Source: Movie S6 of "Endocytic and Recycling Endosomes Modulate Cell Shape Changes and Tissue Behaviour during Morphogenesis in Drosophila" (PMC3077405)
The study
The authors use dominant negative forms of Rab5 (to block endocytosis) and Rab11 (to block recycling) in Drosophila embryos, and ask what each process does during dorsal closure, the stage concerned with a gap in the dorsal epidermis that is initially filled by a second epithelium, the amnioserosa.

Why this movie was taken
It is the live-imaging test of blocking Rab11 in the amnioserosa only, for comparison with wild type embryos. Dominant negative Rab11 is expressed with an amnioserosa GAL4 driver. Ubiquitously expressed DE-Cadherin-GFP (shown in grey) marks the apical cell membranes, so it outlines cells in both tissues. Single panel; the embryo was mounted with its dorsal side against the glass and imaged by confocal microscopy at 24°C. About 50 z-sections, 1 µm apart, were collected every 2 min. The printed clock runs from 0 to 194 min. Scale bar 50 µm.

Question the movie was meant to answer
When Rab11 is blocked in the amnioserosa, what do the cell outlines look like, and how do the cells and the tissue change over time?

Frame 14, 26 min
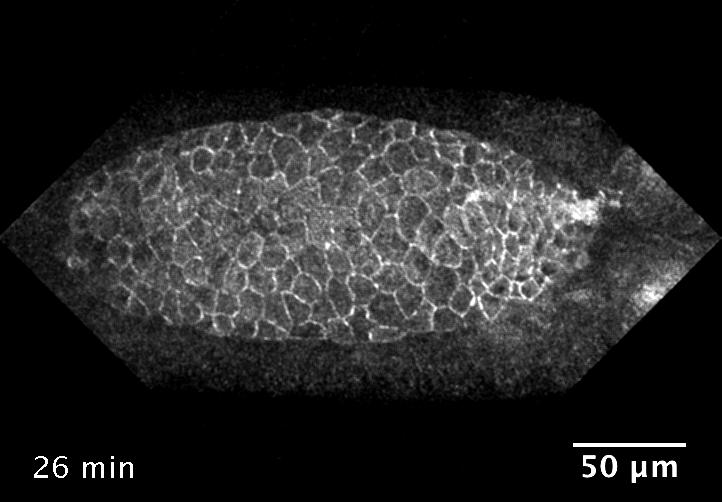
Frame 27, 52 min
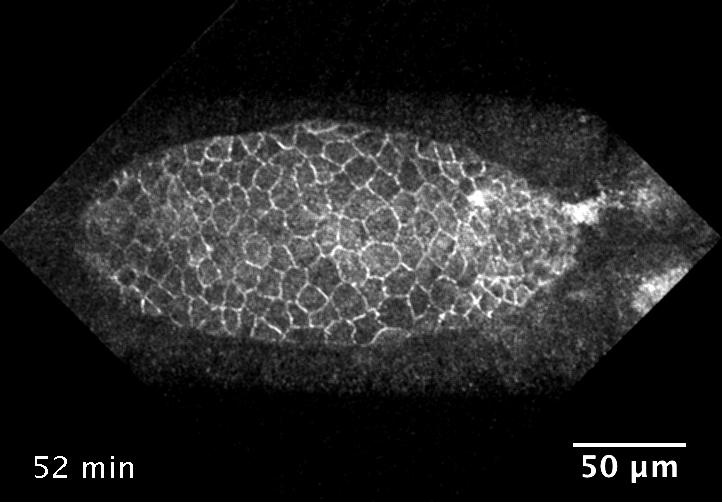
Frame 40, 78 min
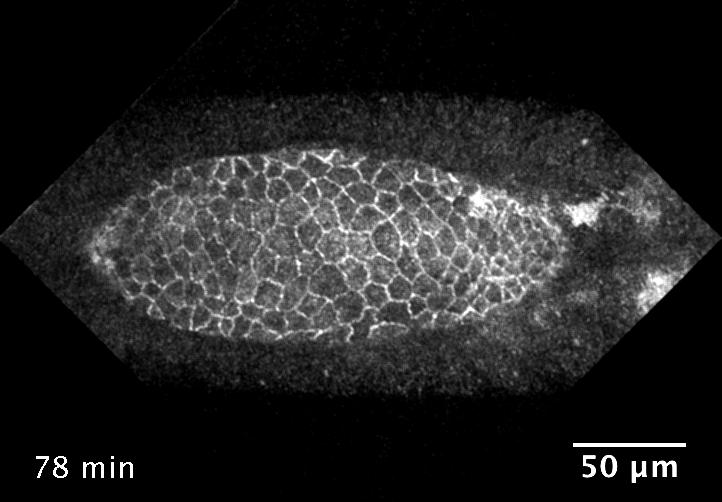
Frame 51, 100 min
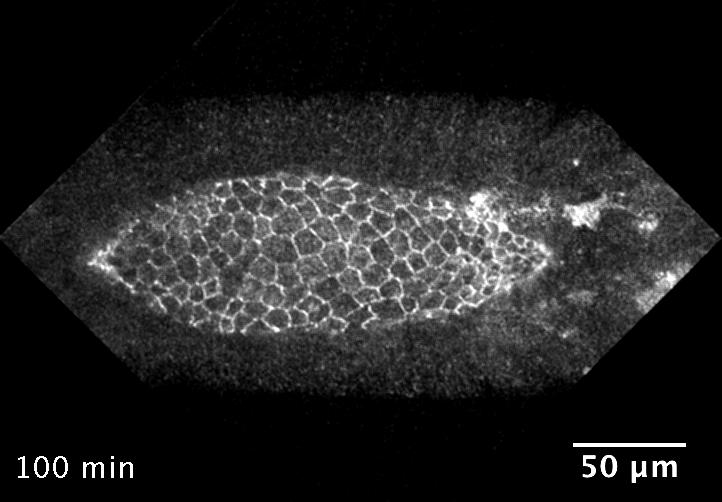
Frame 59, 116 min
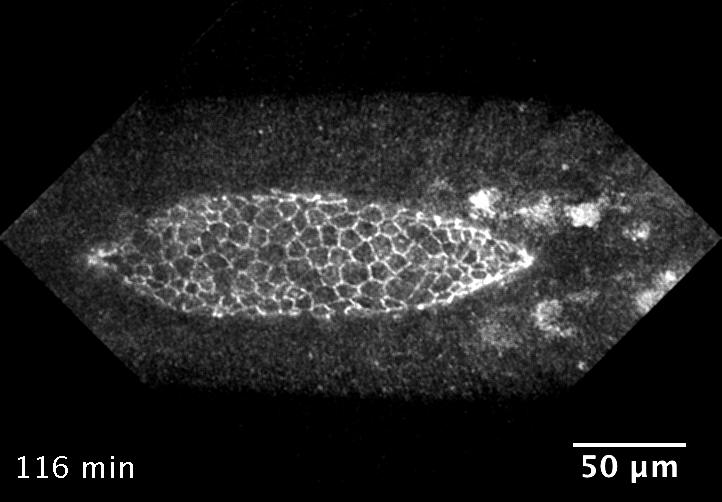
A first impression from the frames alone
Rab11-blocked amnioserosa cells have taut-looking, nearly straight borders from early closure, without the wavy phase of the control. Seen: as soon as central borders resolve (about 38-52 min), DE-Cadherin-GFP draws gently curved or straight lines around rounded polygons, and they stay so while the cells shrink. The earlier notes record zigzag, transversely stretched outlines in the control embryo at a similar sheet length. Inference: early cells lack spare junctional membrane, as expected if Rab11 recycling normally supplies it, or they are already under higher tension. In either case blocking recycling seems to skip a stage of cell shape rather than stop contraction.

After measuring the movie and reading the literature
Blocking Rab11 keeps amnioserosa cell borders straighter
In one fly embryo with the recycling protein Rab11 blocked in the amnioserosa, cell borders were clearly less wavy in early dorsal closure than in one normal embryo, a difference the source paper already reports and measures.

What cannot be settled comes first: there is one movie of this genotype, and nothing in it measures tension or membrane amount. What follows concerns outlines, not causes.

During normal dorsal closure the amnioserosa's cells pass through a stage with zigzag borders and then straighten as they shrink. In the Rab11-blocked embryo that stage is strongly damped. Of the bright borders I could trace at 26-64 min, 90 of 607 (15%) were wavy; in wild type at 0-44 min, 385 of 952 (40%) were, falling to 23% later. The Rab5-blocked embryo gave 268 of 734 (37%), so the method sees waviness when it is there. The same borders recur between frames, so these counts describe one embryo each.

Much of the gap comes from size. Rab11-blocked cells are smaller, and short borders have less room to wave. After wild type was degraded to the same contrast, and border length and cell area were matched, 15-16% of wild type borders were wavy against 8% (27 of 320). Frame medians then overlap. With heavier noise the method cannot tell wavy from straight wild type at all, and mean length over chord barely differs early. Wild type before its time zero, and after 60 min, is as straight as the Rab11-blocked embryo when size is matched. So the difference is real, modest after matching, and confined to one stage.

The likely cause is too little membrane reaching the cell edge, as the authors argue, since blocking Rab5 has the opposite effect. One result cuts against this: with both blocked (Movie S8) borders should return towards wild type, as in the paper's five measured cells, but in my measure they resemble Rab11-blocked borders (19%; 8% matched). Smaller, rounder cells or higher tension remain possible. A later study found straighter amnioserosa borders recoil faster when cut, but I saw no Rab11 test in what I read. 'Skips a stage' is too strong: the paper's plot shows a small rise near 70 min, and some kinked borders remain.

None of this is new. The source paper says of this movie that cells 'showed straighter membranes than in wild type', and of fixed tissue that they 'do not exhibit wavy membranes'. It plots low membrane content, draws it in its model, and suggests that cells may need to pass through the wiggly state. Maps of two more embryos look smooth-edged too.

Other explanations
1) Smaller, rounder, less stretched cells have less to buckle as they contract (about 20%, also a contributor to the main reading). For: matching shrinks the gap; elongation about 1.5 against 2.5-3 in wild type (Fig 5C). Against: 8% against 15-16% wavy after matching size and signal. Elongation was not matched.
2) Higher junction tension (about 12%). For: straighter amnioserosa junctions recoil faster in wild type and Rab5DN (PMC6291457). Against, indirectly: Rab11DN cells constrict more slowly. Needs laser cuts in Rab11DN; none seen in the passages read.
3) Stage offset between the two embryos (about 6%). For: wild type before time zero and after 60 min is equally straight when matched. Against: straight throughout 26-100 min, and fixed early tissue is also not wavy (Fig 4A).
4) Signal or projection alone (about 2%): degrading wild type to the same contrast kept 34-36% wavy borders.

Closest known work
PMC3077405 (source, opened): same movie, observation, membrane-supply explanation and 'wiggly state' remark. Left as new: only a border-level count with size and signal matching.
PMC6291457 (Sumi 2018, passages opened): junction straightness in amnioserosa; Rab5DN gives ruffles; laser cuts link straightness to tension. The opposite perturbation; no Rab11 experiment in passages read.
PMC2763285 (2009, passages opened): reduced Rab11 fragments junctions in ectoderm; DE-cadherin vesicles and Rab5 in amnioserosa; no straightness result in passages read.
PMC3920512 (search opening only, not opened): Rab11 and cell shape via integrin.

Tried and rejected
Sheet-width alignment of embryos: tracker jumped, not used. Mean length/chord: dominated by false traces, shows little difference early, reported as adverse. My earlier statement that S8 is intermediate: withdrawn after a check. Low signal as the cause: rejected at matched contrast, though the method fails at stronger degradation.

